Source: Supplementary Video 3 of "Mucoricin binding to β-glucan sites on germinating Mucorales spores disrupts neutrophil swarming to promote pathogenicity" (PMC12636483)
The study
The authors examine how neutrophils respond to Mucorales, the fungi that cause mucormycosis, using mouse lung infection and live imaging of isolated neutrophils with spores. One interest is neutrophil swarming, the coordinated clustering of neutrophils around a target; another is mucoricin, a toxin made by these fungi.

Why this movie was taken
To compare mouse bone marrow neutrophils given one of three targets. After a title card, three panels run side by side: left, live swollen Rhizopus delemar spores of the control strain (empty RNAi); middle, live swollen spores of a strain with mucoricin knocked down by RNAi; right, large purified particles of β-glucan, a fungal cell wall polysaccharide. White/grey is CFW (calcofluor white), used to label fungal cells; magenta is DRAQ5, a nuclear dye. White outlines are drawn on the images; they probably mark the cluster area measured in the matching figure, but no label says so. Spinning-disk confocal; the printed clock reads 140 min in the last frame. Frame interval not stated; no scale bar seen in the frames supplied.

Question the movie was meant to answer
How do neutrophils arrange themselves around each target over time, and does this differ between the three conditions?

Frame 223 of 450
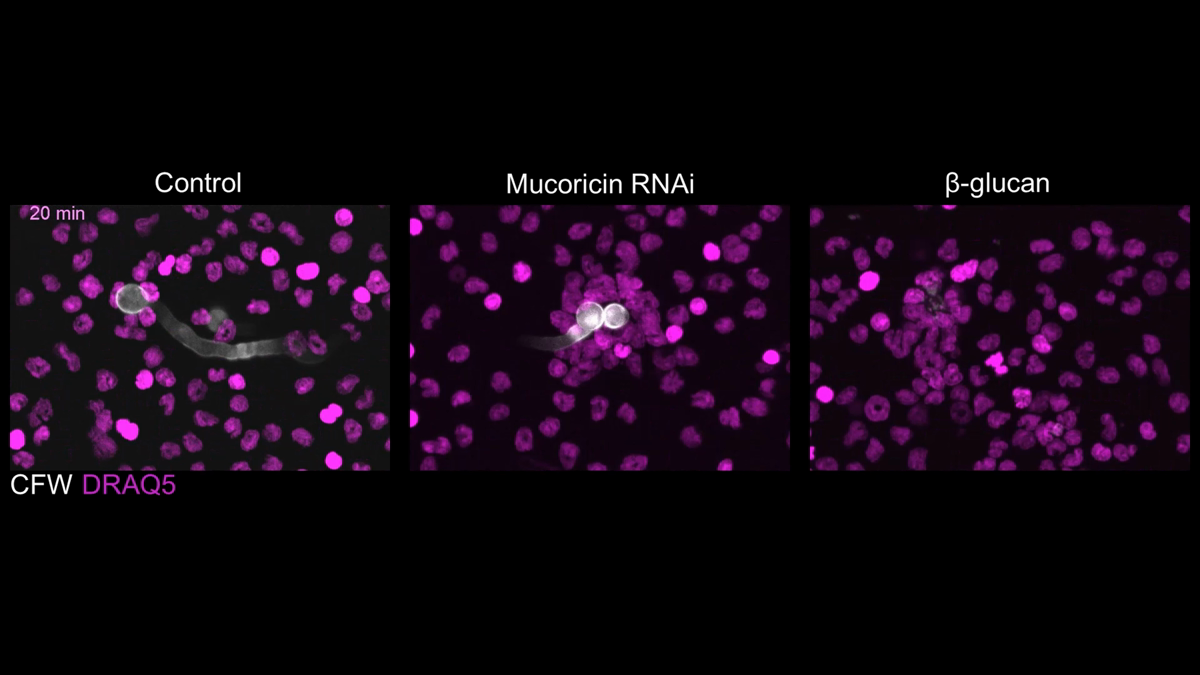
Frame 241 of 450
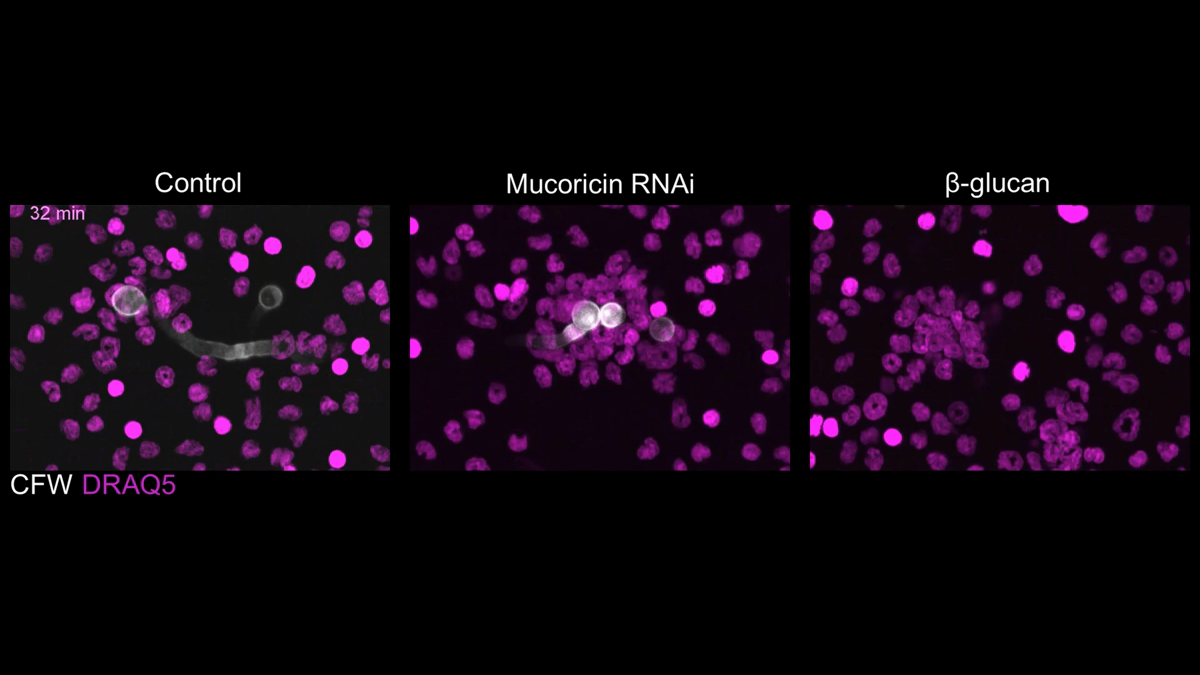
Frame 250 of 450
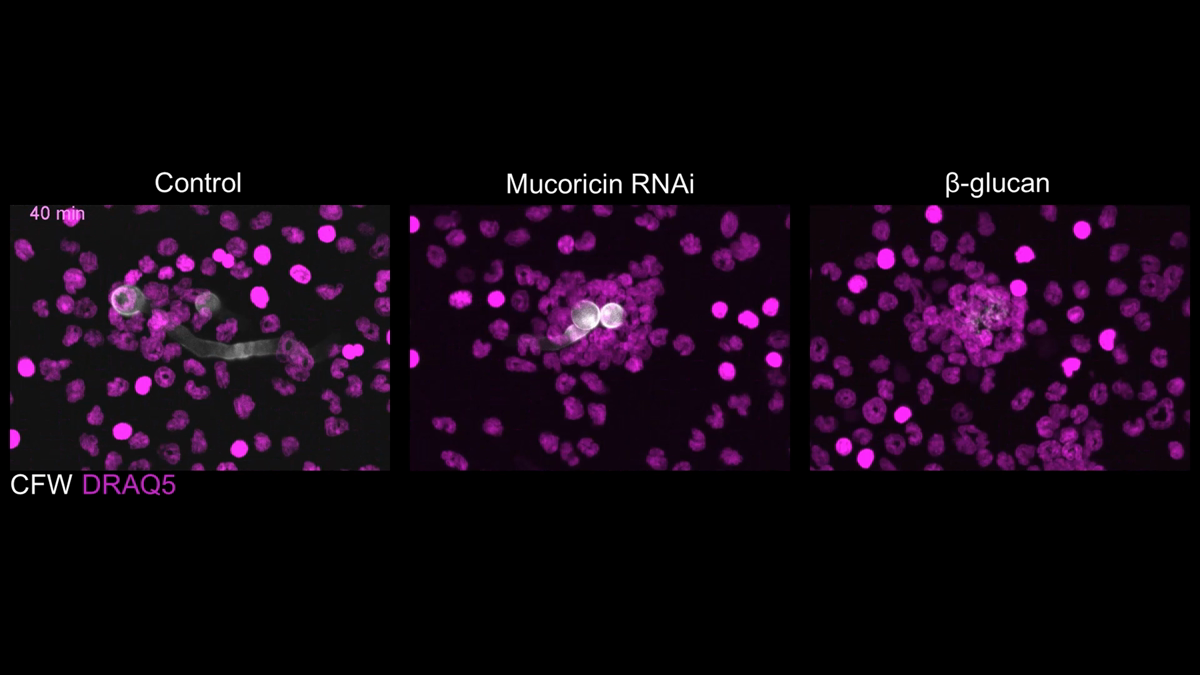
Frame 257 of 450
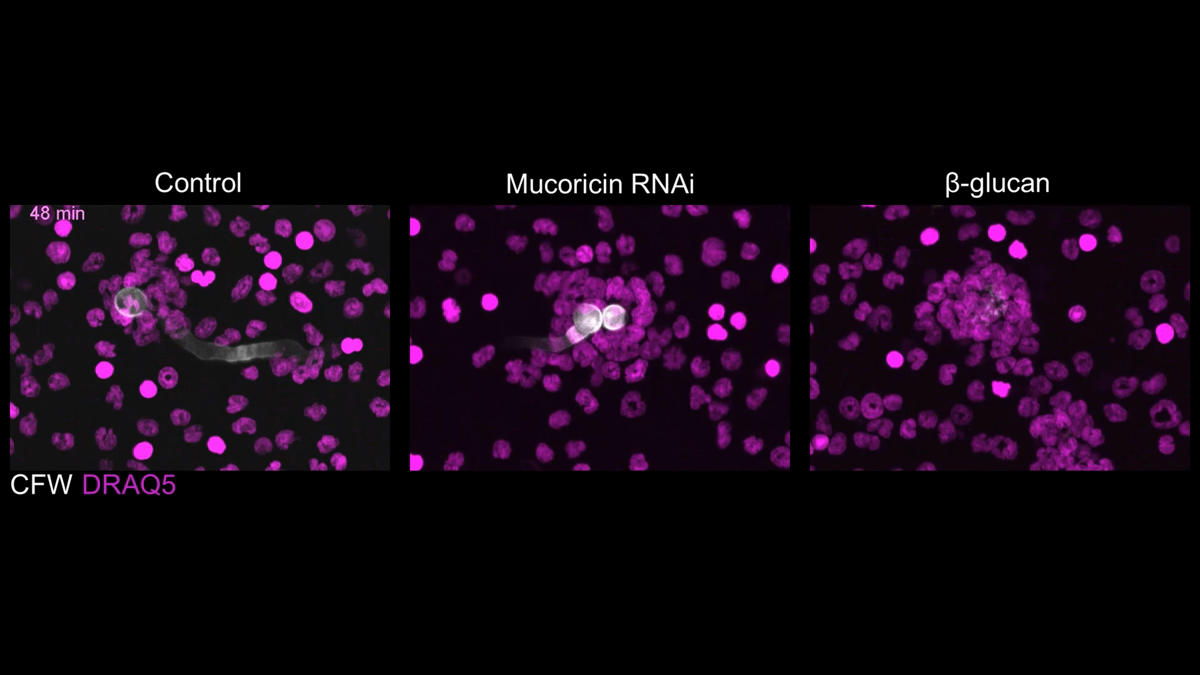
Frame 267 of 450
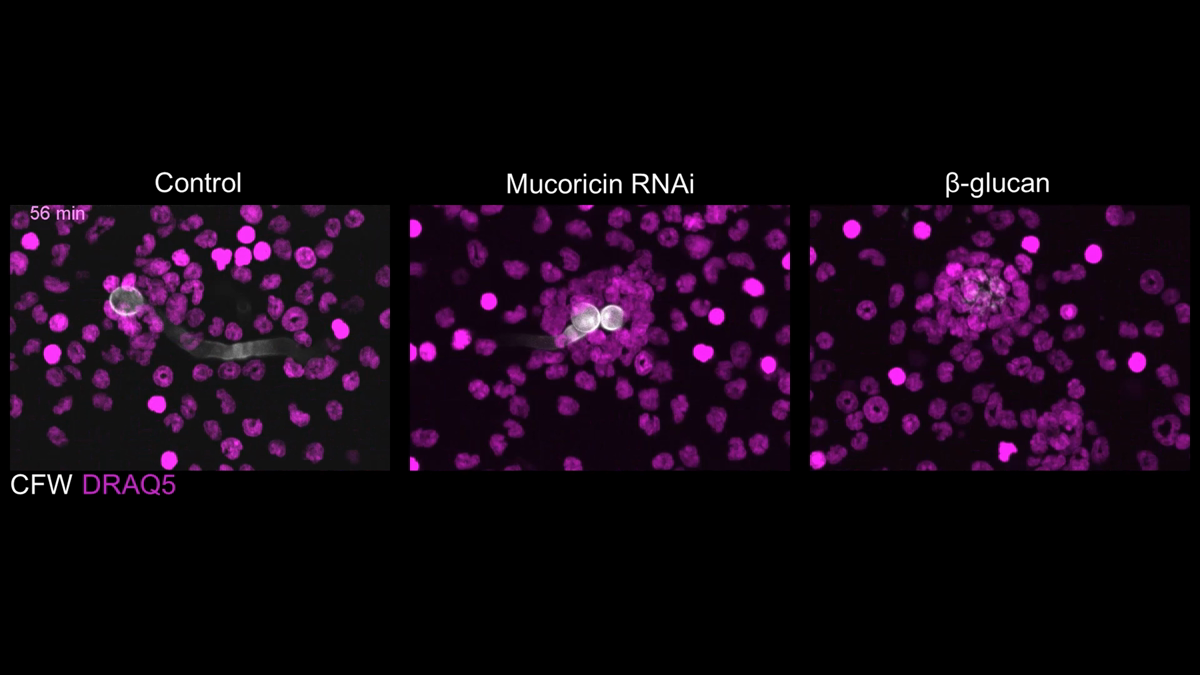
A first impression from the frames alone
Neither germ tube shows clear sustained elongation over about two hours. Seen: the in-plane far end of the control hypha stays in nearly the same place from 20 to 140 min, and the visible end of the knockdown germ tube fluctuates without a steady advance. Established: healthy Rhizopus germ tubes normally extend quickly at body temperature. Inference: growth may be arrested, even in the control where the hypha is mostly bare and swarming is weak, so restraint might not need a large swarm. CFW, which binds nascent chitin, laser exposure or temperature could also stop growth, or the tips may grow out of plane.

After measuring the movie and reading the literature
Rhizopus filaments barely lengthen in neutrophil movies
In two movies where neutrophils meet live Rhizopus, the three fungal filaments that could be followed lengthen little or not at all over one to two hours, but the true tip was visible in only one of them and, with no fungus-only control, the cause is unknown.

Whether neutrophils hold these filaments back cannot be told: no movie shows fungus alone, and lower light, absence of CFW, viability and z-stacks cannot be tested from these files. Rhizopus normally lengthens quickly at body temperature (established knowledge); here three filaments lengthen little or not at all, and the true tip is visible in one.

In Video 3, real images are four minutes apart and the file freezes from frame 367. The control hypha's CFW-visible end moved only 2-5 px/h, roughly 1-2 µm/h on my scale, while its spore drifted 6 px/h the other way. This has no validated sensitivity: implanted growth was not detected in that panel. The knockdown's visible end moved about 6 px/h, half of it shared drift, but averaging shows a faint late tail up to 18 µm further. Implanted growth of 10 µm/h was detected there. Spore saturated area falls while the tube brightens, so focus may explain the tail; slow growth may too. The observation is partly confirmed.

The CFW end need not be the tip. Methods describe labelling dormant spores and washing, and the Video 2 hypha extends past its CFW-bright part from the start. Video 3 alone cannot prove arrest.

Video 2 helps with one hypha. In transmitted light, spore-to-tip length is about 38 µm at 0 min and 39 µm at 72 min (error about 3 µm), and changes about 1 µm from 54 to 86 min. Against this, the raw tip boundary appears to shift about 6 µm from early frames, when a neutrophil hides it. The neutrophil arrives by about 4-10 min and later dies without visible regrowth. That is a sequence in one hypha, not a demonstrated cause.

The claim that restraint needs no large swarm is untested. The control's middle is bare, but its distal part had more neutrophils than background early, falling to background later without visible regrowth.

The paper measures cluster area; Figs. S7 and 3C display the little-changed hyphae without comment in the passages read. Restriction of hyphae by neutrophils is known in Candida, contact-induced branching in Aspergillus, and neutrophil damage to Mucorales. What remains is a tension, by inference: toxin-killed neutrophils are said to allow invasive growth, yet the filmed hyphae show little growth in this window. A fungus-only, label-free control would decide it.

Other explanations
1. The CFW end is not the true tip. SEEN in media-3: the hypha extends several µm past the CFW-bright part at 0 min and later. Methods describe staining dormant spores overnight and washing, so new wall may be dim; that this protocol was used for Video 3 is inferred. About 40% that real growth in Video 3 is hidden this way. It cannot explain media-3.
2. The tip leaves or enters focus. Blurred tails and spore area change together. Methods state z-stacks but not whether the movie is a projection. About 40% contribution, most in the knockdown.
3. CFW, 405 nm light, temperature or medium slowed the fungus in all movies. A humidified incubation chamber is stated; imaging temperature was not found in passages read. Untested; about 40%.
4. Slow real growth in the knockdown (about 10 µm/h): about 30%.
5. Swarm-independent restraint by neutrophils: possible, untested; the control's distal end was not bare early and a cluster sat at its spore.
These are not exclusive.

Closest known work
Nearest: PMC12256248 (opened by passages): swarming strongly restricts live Candida hyphae compared with hyphae alone. Same: neutrophils and pre-formed hyphae. Differs: fungus, human cells, and it has the fungus-alone control lacking here.
PMC7184738 (opened by passages): human swarms delay Candida germination and restrict hyphae for at least 10 h.
PMC5261818 (opened by passages): neutrophil contact with A. fumigatus hyphae induces branching, mimicked by stalling tip extension. I noticed no branches here but did not test for them.
PMC5715954 (opened by passages): review; swollen Mucorales spores and hyphae are susceptible to neutrophil damage.
PMC6158513 and PMC11793069, opened by passages: R. delemar germination and lengthening without host cells; no usable rate in µm/h.
PMC12636483: source.
Left as new: only a per-hypha length reading in Rhizopus for 3 hyphae, 1 with its tip visible.

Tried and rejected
Visual tip reading was replaced by unmixed CFW tracking. The averaged control-end detector was rejected because implants did not move it. Media-3 kymograph and automated spore centroids were noisy (spore x 398-425 px), so hand readings from the scaled figure were used; the kymograph's apparent tip shift is reported as adverse. Media-2 was rejected as a repeat. Six searches gave no usable neutrophil-free R. delemar extension rate, so "normally fast" is established knowledge, not a measured comparator.

